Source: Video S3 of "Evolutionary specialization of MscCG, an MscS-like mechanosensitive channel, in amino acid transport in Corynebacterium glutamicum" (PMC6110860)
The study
The authors made giant spheroplasts (enlarged cells with most of the cell wall removed, using ethambutol, lysozyme and ampicillin) from the Gram-positive bacterium C. glutamicum. They used patch clamp to record its mechanosensitive channels, and micropipette aspiration to measure the mechanical properties of its membrane and of the E. coli membrane.

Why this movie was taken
It is a micropipette aspiration recording of a C. glutamicum spheroplast membrane patch (wild-type ATCC13869 is the paper's standard strain) held in a glass pipette. Constant suction steps of -10, -20, -30 and -40 mmHg are applied through the pipette. Single greyscale view from a confocal microscope (63x water objective), with no colour marker; the pipette tip is at left and its shaft runs to the right. Scale bar 2 µm. The time between frames and the moments of the pressure steps are not given. A companion movie shows E. coli.

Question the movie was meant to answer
How, if at all, do the position and shape of the membrane patch inside the pipette respond to the applied suction steps?

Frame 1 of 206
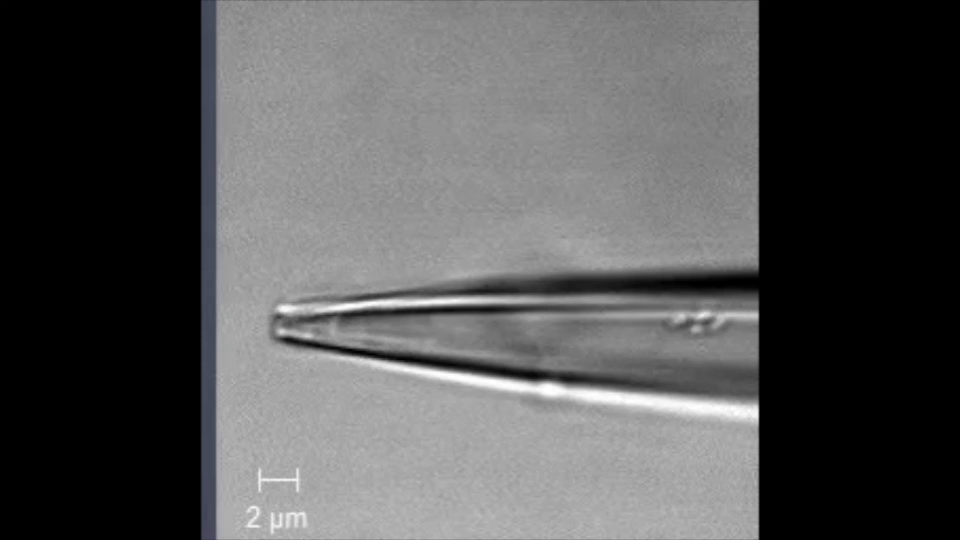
The system is a small disc of *C. glutamicum* plasma membrane, stripped of most of its wall and sealed to the inside of a glass pipette. Normally the peptidoglycan-arabinogalactan-mycolate envelope bears most of the turgor. When osmotic downshock stretches the bilayer, channels such as MscCG and MscL open and release solutes; MscCG also exports glutamate, as known from other work. The spheroplast exposes the bilayer, a membrane rich in anionic lipids such as phosphatidylglycerol, unlike the phosphatidylethanolamine-rich membrane of *E. coli*.

Suction will pull the patch up the shaft. If its rim stays anchored, it should bow into a dome, and by Laplace's law its tension is set by pressure and radius of curvature (T = PR/2). A soft membrane bends and stretches readily, while a stiff one stays flatter. If adhesion to the glass gives way, the whole patch could instead creep inward.

For now the patch appears to be at or near rest. The faint line spanning the lumen about 3 µm inside the tip is probably the membrane, and it looks almost straight, so little net pressure is bending it. Adhesion to glass can still impose some resting tension on a flat patch. No spheroplast body is visible outside the tip, so the patch is probably excised.

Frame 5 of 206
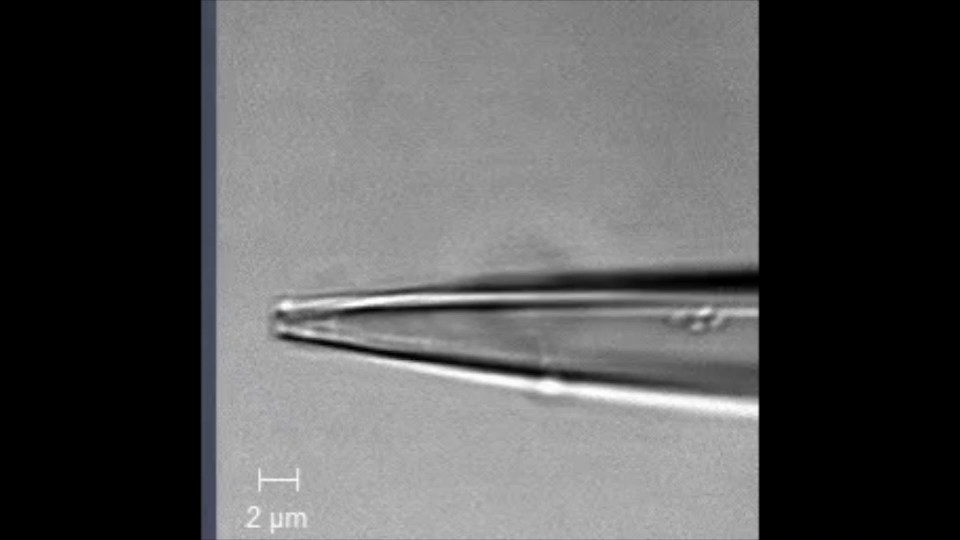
The patch shows no resolvable response to suction yet. The line about 3 µm inside the tip stays at nearly the same distance from the opening and does not bow up the shaft. It is fainter now, but the whole pipette has shifted slightly and its edges have changed contrast, so a small focus change explains this better than membrane thinning or rupture. If this line is the membrane, its rim is still anchored to the glass, and any load so far is too small to bend it visibly.

The same change in focus has brought out a second faint, partial line across the lumen, about 14 µm from the tip beside the bump on the wall. My earlier identification of the membrane is therefore less secure: the deeper line could be the patch, or only an optical edge cast by the bump. It emerges in place rather than travelling there, so it is not evidence of the patch creeping inward. The structure that bulges or slides under suction will probably be the membrane.

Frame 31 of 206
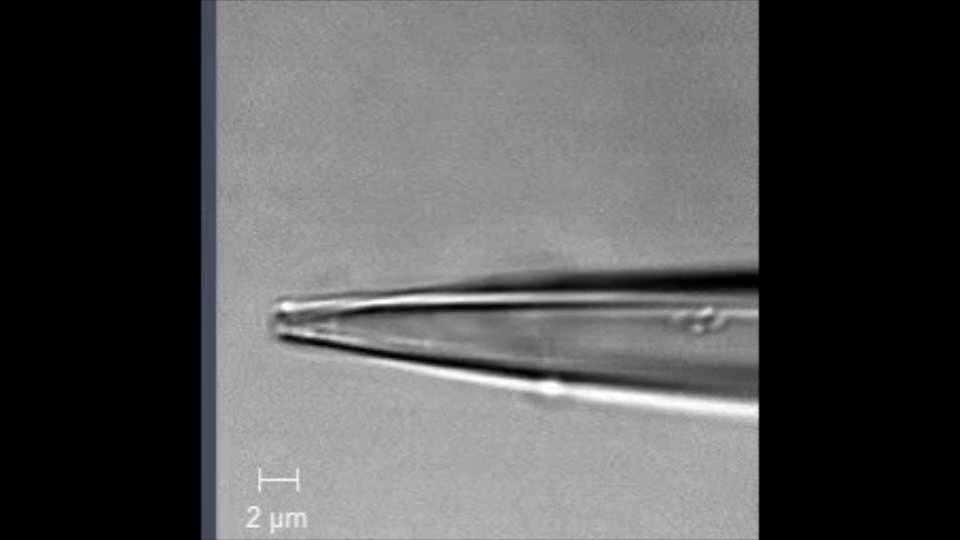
The patch still shows no resolvable mechanical response, so either suction has not yet been applied or the load is too small to bend or slide the membrane visibly. The line about 3 µm inside the tip keeps its position and stays nearly straight. The deeper line beside the wall bump also stays in place; it only loses contrast, becoming hard to trace by the end. Because shadows outside the pipette fade too, a slow focus drift explains this better than membrane rupture, and which line is the membrane remains open.

If the first -10 mmHg step were already on, immobility would not mean a slack membrane. By Laplace's law, a patch that stays flat under pressure has a large radius of curvature and therefore a higher tension than a domed one. A stiff bilayer, with its rim held by adhesion to the glass, could behave this way, but without the pressure timing an unloaded patch is the simpler reading.

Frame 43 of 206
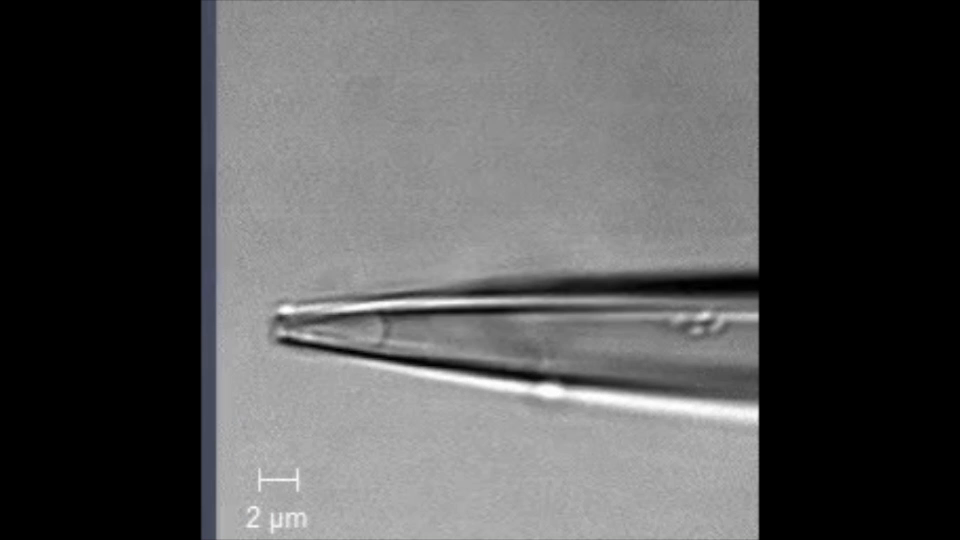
The patch has yielded to load: the membrane moved up the shaft and bowed inward, so its rim must have shifted along the glass. Nearly still up to frame 36, it jumped about 2.4 µm between frames 36 and 37, from about 3 to about 5.5 µm inside the tip, then held still as a shallow dome convex toward the suction side. No intermediate position is caught. A step of suction, probably the first (-10 mmHg), explains this best, although the movie shows no pressure. The deeper line beside the wall bump did not move, so it was not the patch; the near-tip line was.

The dome now spans a wider part of the lumen. A bilayer usually tears after only a few percent of stretch, so the extra area probably came from membrane lining the glass or held in folds. Holding still suggests that adhesion and membrane tension balance the load again. With a radius of roughly 1 µm, as the dome's outline suggests, -10 mmHg would give somewhat under 1 mN/m, well below the tension that opens MscL in other work.

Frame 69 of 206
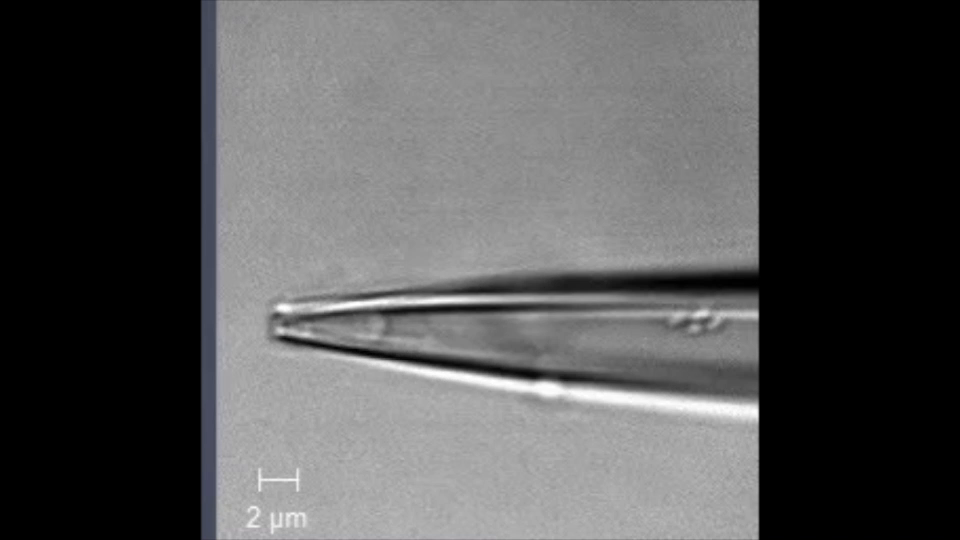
The patch is holding close to its new position, with its rim largely gripped by the glass against whatever suction is on. The dome stays about 5.5 µm inside the tip, still convex up the shaft. Once the shared shift of the pipette is allowed for, its crest has advanced by less than 0.1 µm and looks slightly rounder, a change small enough that focus drift could share in it. The membrane looks fainter by the end, most likely from focus drift, since it remains traceable across the lumen.

This near-plateau matters because the jump of about 2.4 µm was not the start of fast, steady creep. If suction is constant here, the membrane moved quickly and then almost stopped, as expected if the rim slips until adhesion and tension can carry the load. A patch dominated by viscous flow would probably keep advancing much faster. A slight advance with a rounder crest could be slow creep, or a small answer to a larger suction step; the frames cannot separate these.

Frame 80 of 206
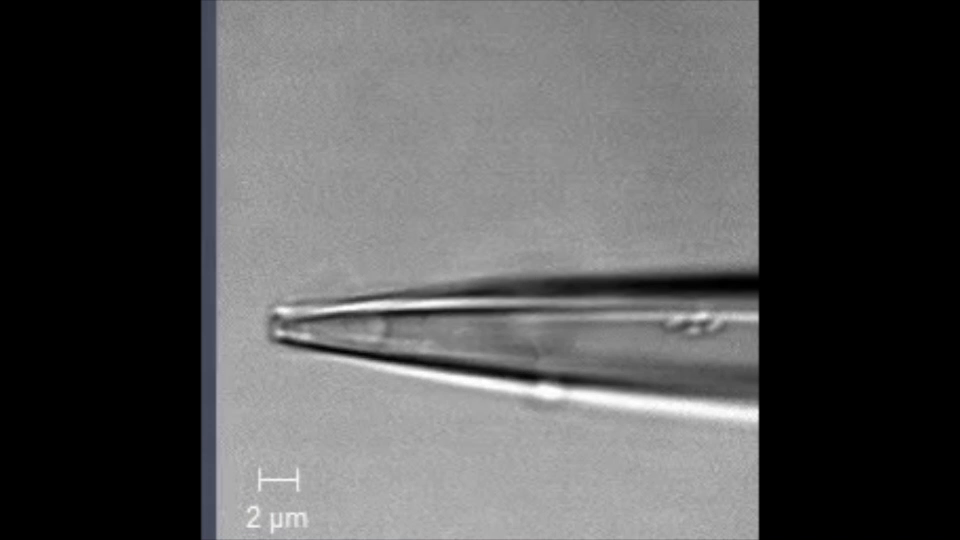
The patch is still holding, its rim largely gripped by the glass and its rounded dome about 5.5 µm inside the tip. Over these few frames any movement is within the image jitter, but the crest now lies roughly 0.1 µm deeper than just after the jump, so a very slow inward drift may be adding up. The membrane is clearer again across the lumen, which supports focus drift rather than thinning or tearing as the cause of its earlier faintness.

The longer hold strengthens the idea that adhesion and membrane tension nearly balance the load after the jump, leaving at most a small viscous creep. If suction rose again in this interval, the added tension produced no second abrupt slip of the rim. Unchanged suction fits equally well.

The deeper line beside the wall bump has also come back into view, in the same place. It could be an optical edge or residual membrane stuck to the glass, but nothing shows it carrying the pressure load.

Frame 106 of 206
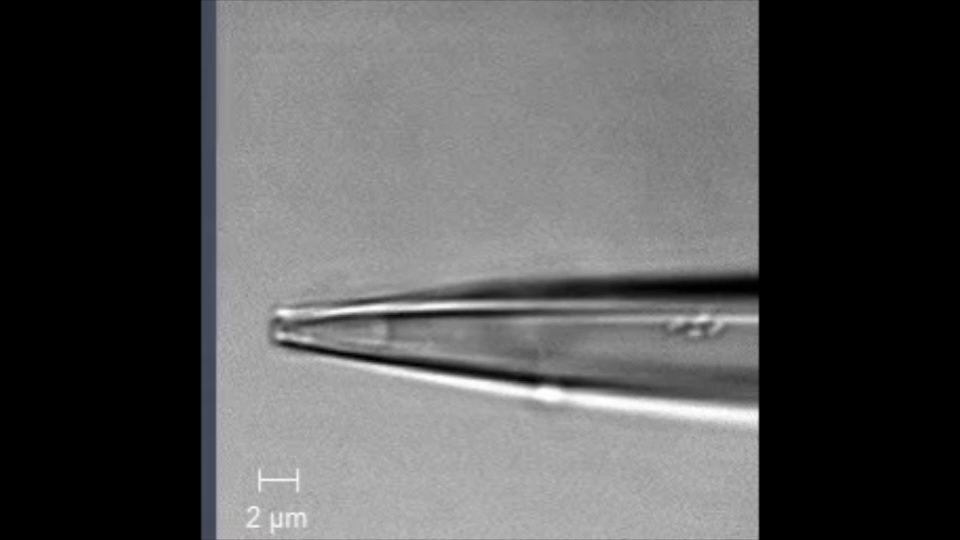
The patch is now creeping slowly inward: its dome keeps its general form while its crest moves about 0.1 µm further up the shaft over this interval, reaching a little over 0.2 µm beyond where the jump left it. Marks elsewhere on the pipette do not show a matching shift, so the advance is probably real, although the focus also changes here. The membrane looks fainter and perhaps straighter at the end, but its contrast drops along with that of the deeper line, so refocusing explains this better than a loss of load or a real flattening of the dome.

The creep is about a tenth of the first jump and has no sharp onset. Slow viscous flow of membrane along the glass, slight further slip of the rim, or a soft membrane stretching a little under raised suction would each produce it. Adhesion and tension therefore carry most of the load, but not with complete rigidity. The patch remains traceable across the lumen, with no sign of tearing. Without the pressure timing, this creep cannot be turned into a viscosity or a stiffness.

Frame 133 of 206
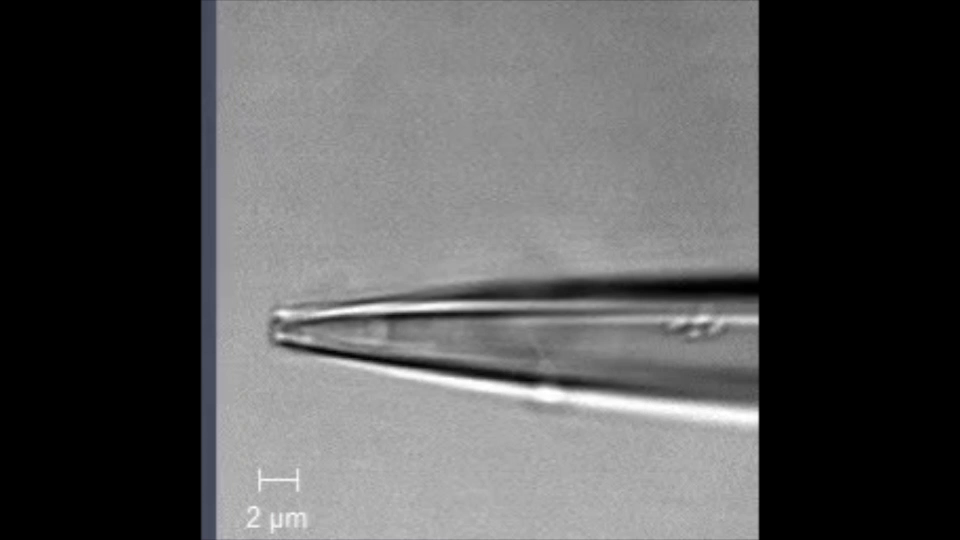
The patch has stopped creeping: its dome sits at the deepest place it has reached so far, about 0.25 µm beyond where the jump left it, and shows no slip, bulge or tear that stands out from the small flicker in contrast. The earlier slow advance has levelled off, so rim adhesion and membrane tension once more balance whatever suction is on. Viscous flow that ran on at a constant rate would not settle in this way; a viscoelastic patch approaching a new balance would.

The patch edge looks close to straight here, so its curvature is too uncertain to tell a tightened membrane from one whose load has simply stayed constant. If suction was stepped up in this interval, the extra tension was probably taken up without breaking the contact with the glass; an unchanged pressure fits just as well.

The deeper line beside the wall bump is clearer again but stays in place, so nothing suggests it carries load.

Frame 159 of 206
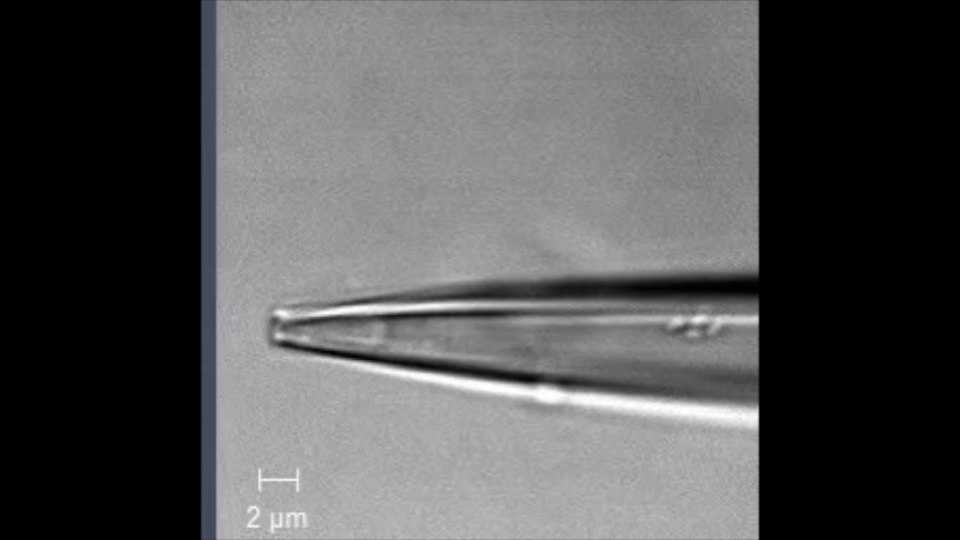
The patch is still holding close to its deepest position, nearly 6 µm inside the tip: its rim makes no further abrupt slip up the shaft and no clear slide back. The crest may have eased toward the tip by less than 0.1 µm, but features at the tip itself shift about half as much as the focus changes, so this is too small to count as recoil. In several of these frames the membrane again looks gently convex toward the suction side, so its near-straight look in the last note was probably a contrast effect rather than a flattened, unloaded patch.

A dome that persists without advancing fits a patch still under pressure, with bilayer tension balancing the suction and the rim's adhesion to the glass carrying that tension. Either the suction is unchanged, or a larger step has raised the tension without reaching the threshold for slip. The line beside the wall bump fades in place by the end, with no sign that it carries load.

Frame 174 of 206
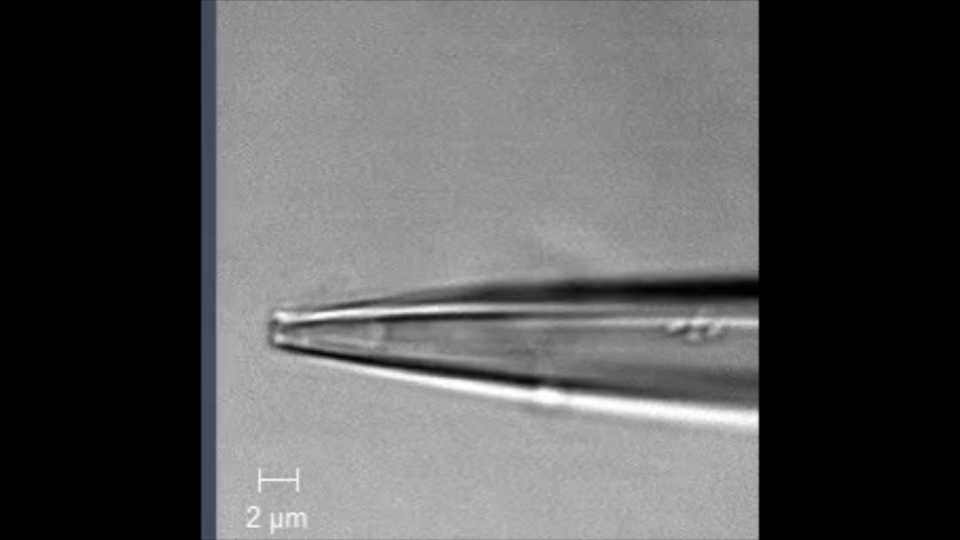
The patch did not visibly move: its rim still grips the glass about 5.5 µm inside the tip, and the membrane stays gently convex toward the suction side. Small differences in how rounded it looks are no larger than the flicker between neighbouring frames, so they do not show a new rise in tension. The line beside the wall bump again becomes clearer without moving, consistent with a focus change.

The intact dome is plausible even if later steps are already on. With a radius of roughly 1 µm, -40 mmHg would put only about 2.7 mN/m on the bilayer, below the tension usually needed to tear a membrane or open *E. coli* MscL in other work. Adhesion could therefore remain the weakest link, as in the earlier jump, but here it holds. Unchanged suction still fits equally well, so this hold does not by itself show that the membrane is stiff.

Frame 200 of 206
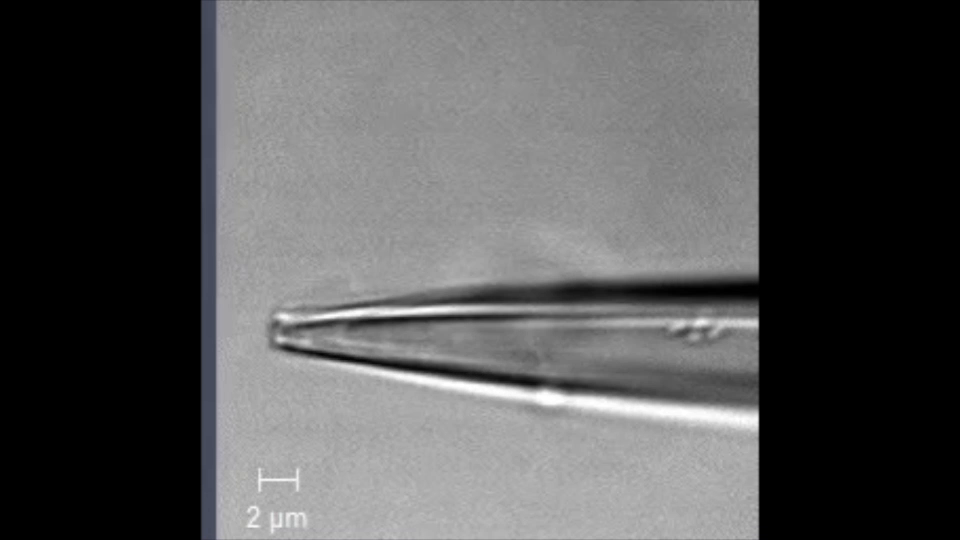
The patch has given up its long-held position and recoiled toward the tip. Its dome is still deep in the shaft through frame 190. At frame 191 that curved edge has gone, and a weaker, flatter edge lies roughly 4 µm inside the tip, nearly 2 µm back. Over the next three frames the edge settles about 0.3 µm closer to the tip, then almost stops. The pipette walls and the line beside the wall bump remain clear, so a focus change explains this poorly.

Released suction is the likeliest cause: with the load off, membrane tension would pull the patch back and flatten it. A fast spring-back followed by a short, slower settling is what a viscoelastic membrane dragging along glass would give. The companion *E. coli* patch also springs back in a single step, which favours a planned release. Rupture, leaving a remnant on the glass, is possible because the new edge is faint, but a partial line still crosses the lumen. A further suction increase would not move an intact patch this way.

The recoil changes my earlier reading: a rim held firmly by adhesion should only flatten in place, so the first jump was probably partly reversible rather than pure frictional slip. Stopping about 0.4 µm short of the starting place suggests some lasting slip or remaining load.

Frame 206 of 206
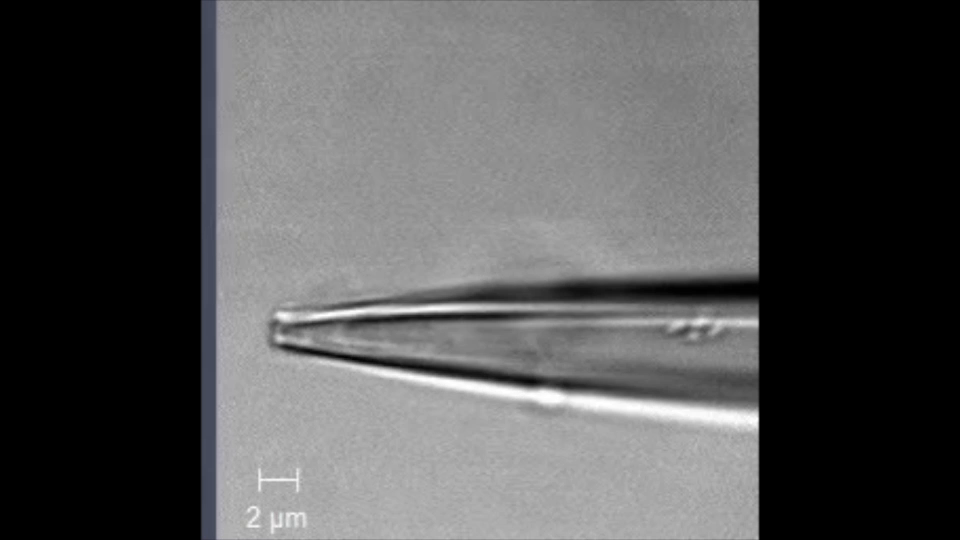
The patch has almost stopped moving: its faint, fairly flat edge lies about 3.5 µm inside the tip, and any further easing toward the tip in this interval is under 0.1 µm, close to the flicker. The recoil therefore had two parts, a sudden spring-back and a brief settling of a few tenths of a micrometre, and it has ended nearly 0.4 µm short of where the patch began.

This resting place fits an unloaded patch whose rim has caught on the glass again, but a membrane remnant left after rupture would also stay still. The weak, partial edge cannot decide between them; an electrical seal recording could.

Over the movie, the membrane shows one abrupt inward displacement into a shallow dome, a long hold with a slight slow advance, and an abrupt partial return, rather than four resolvable movements matching the four suction steps. Sliding along the glass probably accounts for much of that displacement, so position alone could overstate membrane stretch. Estimating stiffness needs the pressure timing, the dome curvature and the area of membrane lining the glass.

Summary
A *C. glutamicum* membrane patch, stripped of most of its wall, seals to the pipette glass. Suction bows it, bilayer tension balances the pressure, and adhesion at the rim carries that tension. Through frame 36 the patch sat nearly flat about 3 µm inside the tip. At frame 37 it had jumped about 2.4 µm up the shaft and become a shallow dome, of roughly 1 µm radius, convex toward the suction side. A suction step is the likeliest cause, with the rim sliding along the glass. The patch then held through frame 190. Within that hold its crest crept about 0.25 µm further in (roughly frames 55-115), levelled off, and may have eased back slightly; focus drift limits how far such small shifts can be trusted. At frame 191 the dome had gone, and a fainter, flatter edge lay about 4 µm in; it settled within a few frames to about 3.5 µm, nearly 0.4 µm short of the start. Released suction with recoil explains this best, though rupture leaving a remnant is possible. Frame interval and pressure timing are unknown, so these events cannot be given in seconds or assigned to particular steps.

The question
The movie answers partly. The patch responded in both position and shape: it moved about 2.4 µm up the shaft and changed from nearly flat to gently domed (frames 36-37). It held there with only a small, gradual further advance (frames 37-190), then largely returned and flattened (frames 191-206). I saw one large inward displacement, not four graded responses to -10, -20, -30 and -40 mmHg. Later steps may lie hidden in the slow advance or in curvature changes too small to resolve. The movie therefore cannot give a pressure-response relation or a stiffness. The companion *E. coli* patch, in a different pipette, shows the same pattern of one jump, a hold and one return, but moves only about 0.2 µm at the jump and 0.3 µm in all. The direction of that contrast agrees with reports that *C. glutamicum* membrane is much softer than that of *E. coli* (PMC7835871, PMC9861469), although two patches in different pipettes cannot establish it.

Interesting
1. The lumen is roughly 1.3 times wider where the patch stops after the jump (frame 37) than where it began, so its spanning area grew by about 60%. Bilayers tolerate only a few percent stretch, so extra lipid probably came from folds or glass-lining membrane. Confidence is moderate, because edges are blurred. A fluorescent lipid dye with photobleached marks would reveal inflow.

2. The patch moved abruptly, then crept only about a tenth as far before levelling off, suggesting that adhesion yields at a threshold and that viscous creep is small. Confidence is moderate for the jump and low for the creep and the mechanism. Fine pressure ramps with synchronized imaging, on glass with altered charge or coating, would test whether adhesion sets the threshold; the anionic lipids might matter, since anionic liposome patches stretch more readily than neutral ones (PMC9861469).

3. The patch returned most of the way in one frame and settled over a few more (frames 191-206), suggesting that rim movement is largely reversible, perhaps because membrane near the tip pulls it back. Confidence is low, since the faint edge could be a rupture remnant. Repeated load-unload cycles with simultaneous seal-resistance recording would separate recoil from rupture.

